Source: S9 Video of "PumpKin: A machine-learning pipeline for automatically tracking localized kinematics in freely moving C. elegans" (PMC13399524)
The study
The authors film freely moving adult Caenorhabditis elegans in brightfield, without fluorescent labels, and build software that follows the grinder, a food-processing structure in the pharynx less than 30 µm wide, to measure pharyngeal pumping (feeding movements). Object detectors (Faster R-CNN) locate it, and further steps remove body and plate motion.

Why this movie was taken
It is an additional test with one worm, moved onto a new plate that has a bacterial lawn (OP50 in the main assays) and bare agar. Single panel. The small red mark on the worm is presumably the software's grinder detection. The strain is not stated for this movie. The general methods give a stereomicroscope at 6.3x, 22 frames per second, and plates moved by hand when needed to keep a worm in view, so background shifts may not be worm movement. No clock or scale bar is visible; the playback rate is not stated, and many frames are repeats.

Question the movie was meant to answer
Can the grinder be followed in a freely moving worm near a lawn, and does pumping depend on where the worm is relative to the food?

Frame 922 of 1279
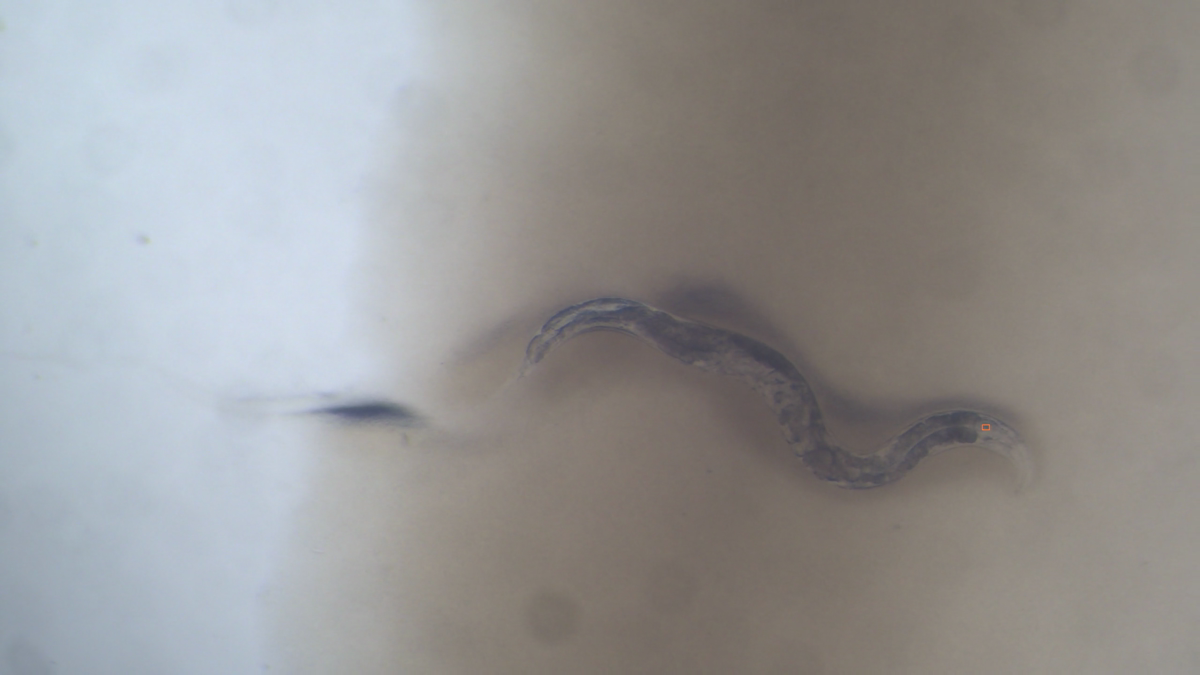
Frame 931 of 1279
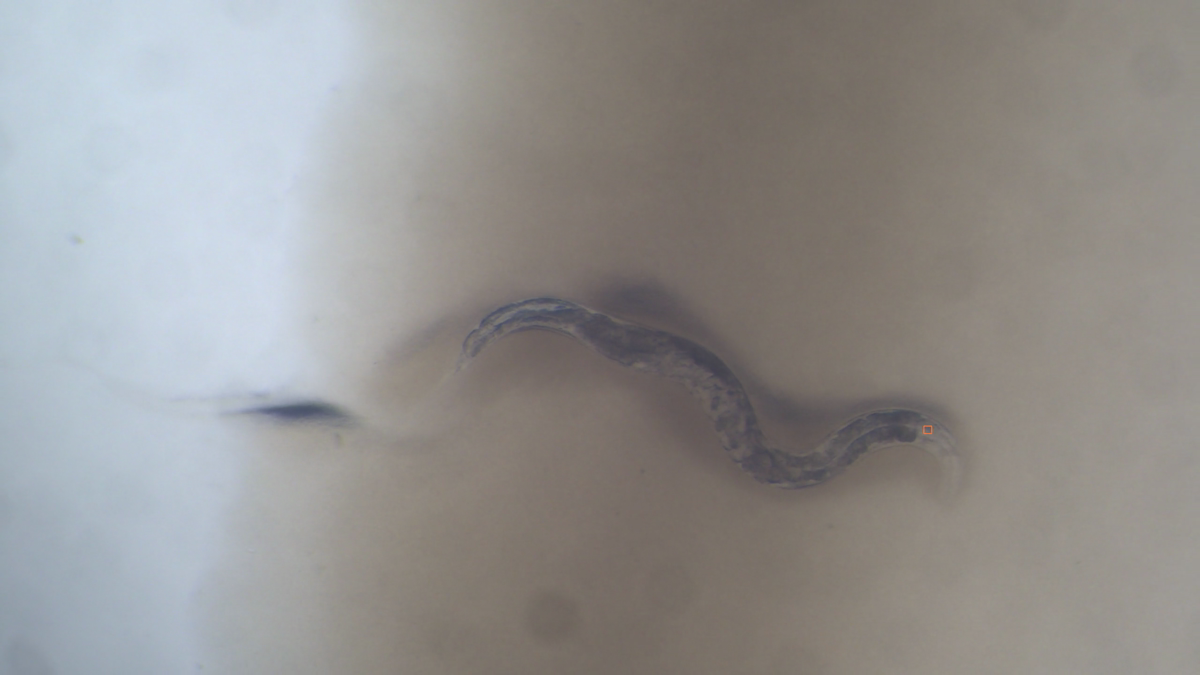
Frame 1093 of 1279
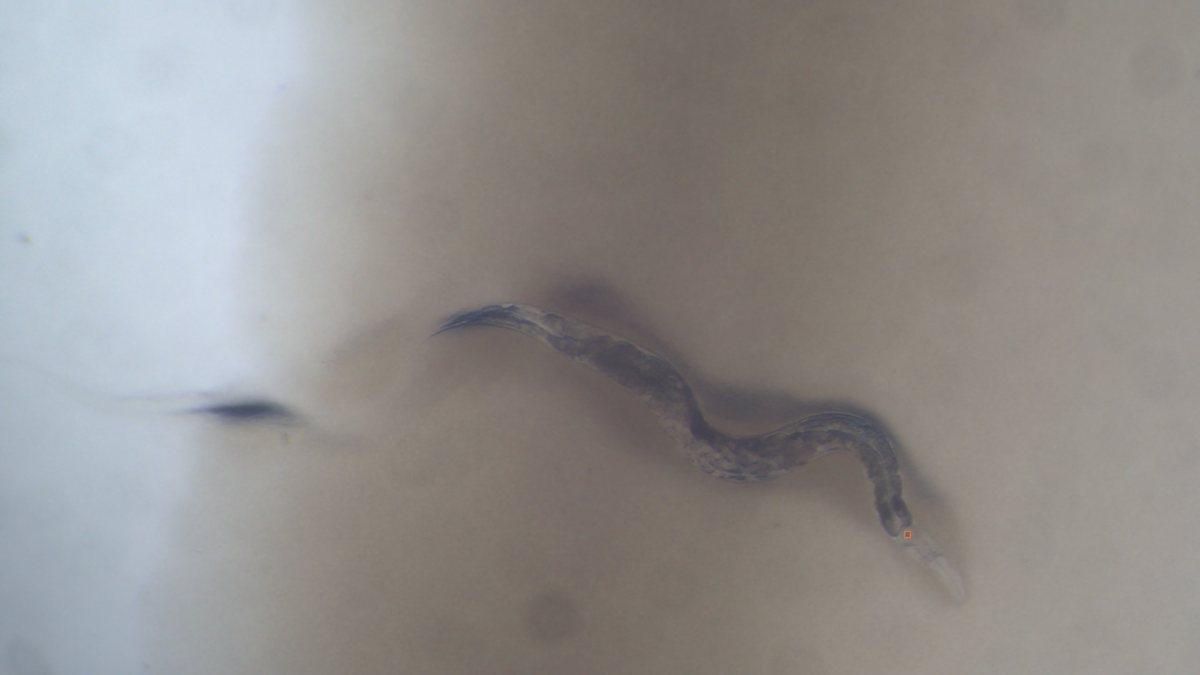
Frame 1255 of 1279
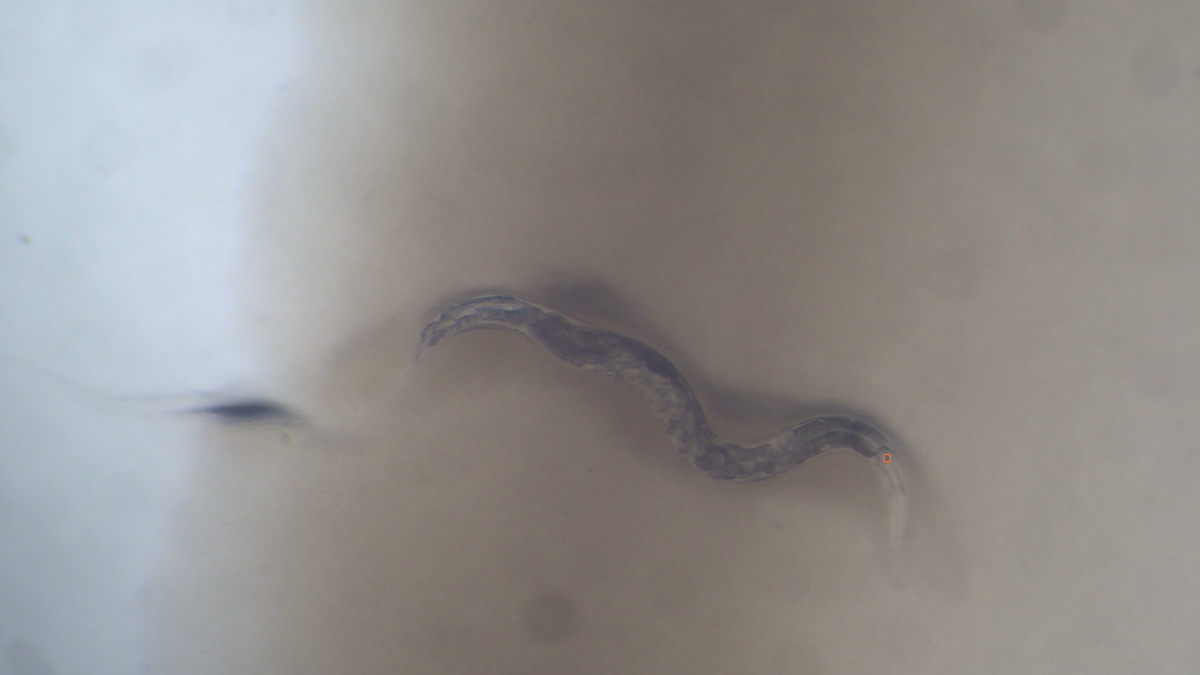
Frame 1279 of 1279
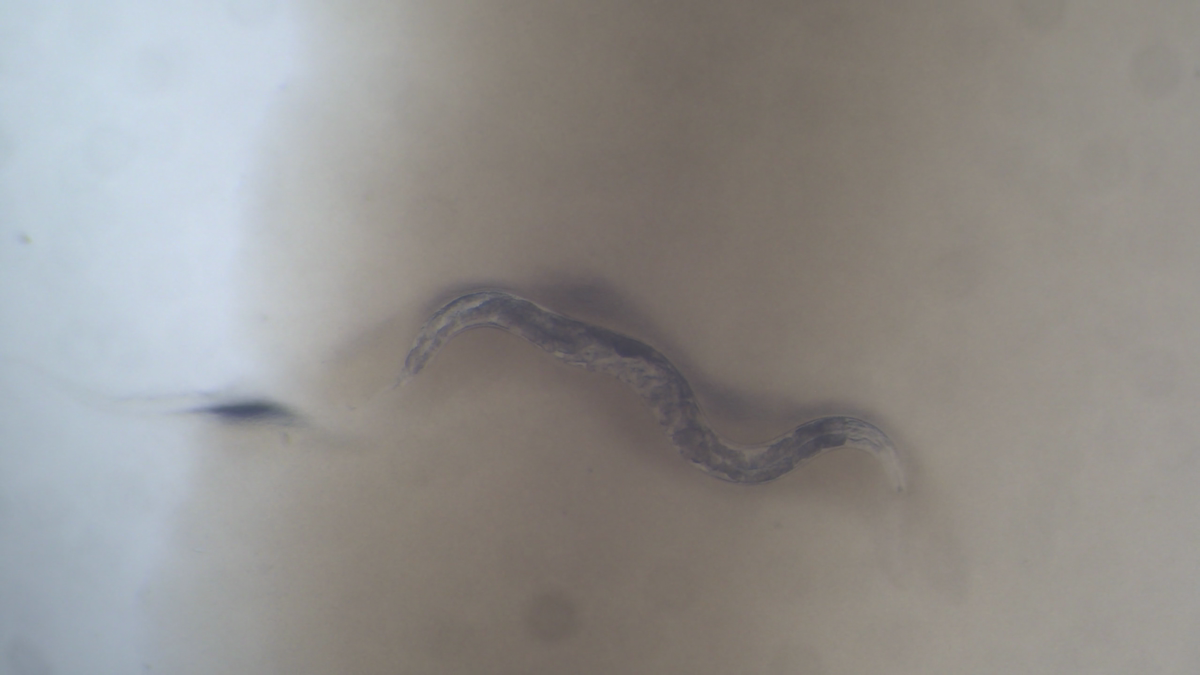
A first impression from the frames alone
The pause and first reversals occur as the head passes from the dark lawn rim into a paler zone. Seen: the lawn is not uniform. A dark band lies along its margin and a paler region lies farther in. The pale region moves into view with the plate, so fixed illumination alone does not explain it. The head reaches the transition at about 986-1023, the worm barely moves from about 1059 to 1096, then it backs toward the darker rim. The notes treat the lawn as one environment and do not make this link. Established knowledge: bacterial lawns often have thicker borders, thick bacteria lower local oxygen, and worms change reversal and turning when oxygen or food changes. Inference: a drop in food density or a rise in oxygen at the inner edge of the rim may have tipped the worm into reversal, which would keep it near the border. This is one event in one animal, so coincidence is quite possible, and darkness may show surface slope rather than thickness.

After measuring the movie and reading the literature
Worm pauses and backs up after entering food
In one movie of one worm entering a bacterial lawn, the worm slows to a stop and backs up twice, but about 15 seconds after its head passed the darkest part of the lawn rim and with no sharp boundary there, so a trigger at the rim's inner edge is not supported, though it cannot be ruled out.

The deciding test, reversal starts aligned to nose position across many worms on lawns of measured thickness or oxygen, cannot be run: there is one worm, one entry and two reversals. The weaker test available, whether reversal coincides with a brightness step, came out against the first reader's explanation.

The parts of the observation are mostly real. Separating fixed illumination from plate position gives a dark trough of about 0.48 of the agar value, rising inward to about 0.7, and the trough travels with the plate. With the plate still, body texture shows advance fading to zero by about frame 1045, a 50 px reversal at 1096-1129, a slight creep forward, and a second reversal from about 1240. The same measurement finds no reversal in two of two earlier still windows.

The link to the rim is weak. The grinder passed the darkest point at about frames 600-640. The worm then went about 0.4 mm farther in over 15-17 s, through the steepest brightening, without reversing in the window measured. There is no step at 986-1023. The second reversal starts over slightly darker background than the first, and neither brings the head back to the darkest part.

Some measurements favour the reader. Both reversals, and the stop, fall near the palest inner lawn the worm reached. Depth and time since entry rise together, so one worm cannot separate them. Pumping has a shallow dip near 40 s, although it mostly stays near 4-5 per second. Slowing is also uneven, with dips near 400-430, 766 and 840-850 that recovered, so it is not a clean decline.

My reading is ordinary post-entry slowing and dwelling, about 75% likely and inferred. The nearest paper opened, PMC4743430, describes slowing, a pause, about a body length of advance and then dwelling; its halt is more abrupt and at the outer edge. In S1 and S3, two of two on-lawn worms appear to back along their tracks without such a crossing. That is by eye, because the attempted measurement gave no output.

A plate push ended about 5 s before the first reversal; this makes it unlikely but not impossible as a cause. The head leaves an imprint in the bacteria, so resistance is possible. Neither oxygen nor thickness was measured.

In the passages searched and the one figure that shows this experiment, Fig 4, the paper reports only pumping. What remains new is a single coincidence, which deserves little weight.

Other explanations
1) Sensed fall in food density or rise in oxygen at the inner rim (about 13%). For: 2 of 2 reversals and the full stop fall near the palest inner lawn reached; pumping has a shallow dip near 40 s. Against: change is gradual, its steepest part was crossed forward, delay from the darkest point is 15-17 s, and reversal 2 starts over slightly darker background. Oxygen and thickness were not measured, so slow integration is not excluded.
2) Hand movement of the plate (about 6%). For: the push at 910-950 is the last before the stop. Against: reversal 1 starts about 145 frames (5 s) later; earlier pushes (46-180, 280, 586-660) were not followed by reversal in the next still window.
3) Touch, resistance of thick bacteria, defecation or egg-laying (about 6%). For: the head leaves an imprint in the lawn when withdrawn, so the medium is soft. Against: no obstacle or egg seen by eye; reversals about 5 s apart, too close for two defecation cycles (established knowledge). Not otherwise tested.
4) Plate motion or splicing as artefact: excluded for both reversals, since plate shift is constant within about 1 px from about 990 and frame differences are smooth.

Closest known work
Nearest, opened in passages: PMC4743430: on meeting a lawn worms slow to a near halt within 3 s, pause, advance about one body length in a minute, then mostly dwell. Same: limited inward advance and a stop after food entry. Differs: there the halt is abrupt at the outer edge; here slowing is uneven and the full stop comes deeper. What is left as new: only the coincidence of the stop and two reversals with the paler inner lawn in one worm.
Others opened in passages: PMC12422737, slowing at patch edges; PMC13401234, food-entry and basal slowing under separate amine control; PMC7202895, bacterial lowering of oxygen slowing crowds of worms. None of the passages read shows reversal at an inner rim. Seen as search abstracts only: PMC3937155 and PMC12796780, npr-1 variation or ethanol withdrawal changing preference for lawn edges or thicker parts.

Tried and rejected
Plate tracking from lawn profiles is unreliable before about frame 46 and was not used there. Red-mark tracking fails in parts of 390-530 and was filtered. Kymographs of S1 and S3 returned no output, so their backing rests on stills. Fixed illumination as cause of the pale zone: tested, rejected. Two literature searches for reversals at thick lawn borders found no close match, which is weak evidence of absence. Darkness was not converted to thickness: it may include surface slope and scatter.

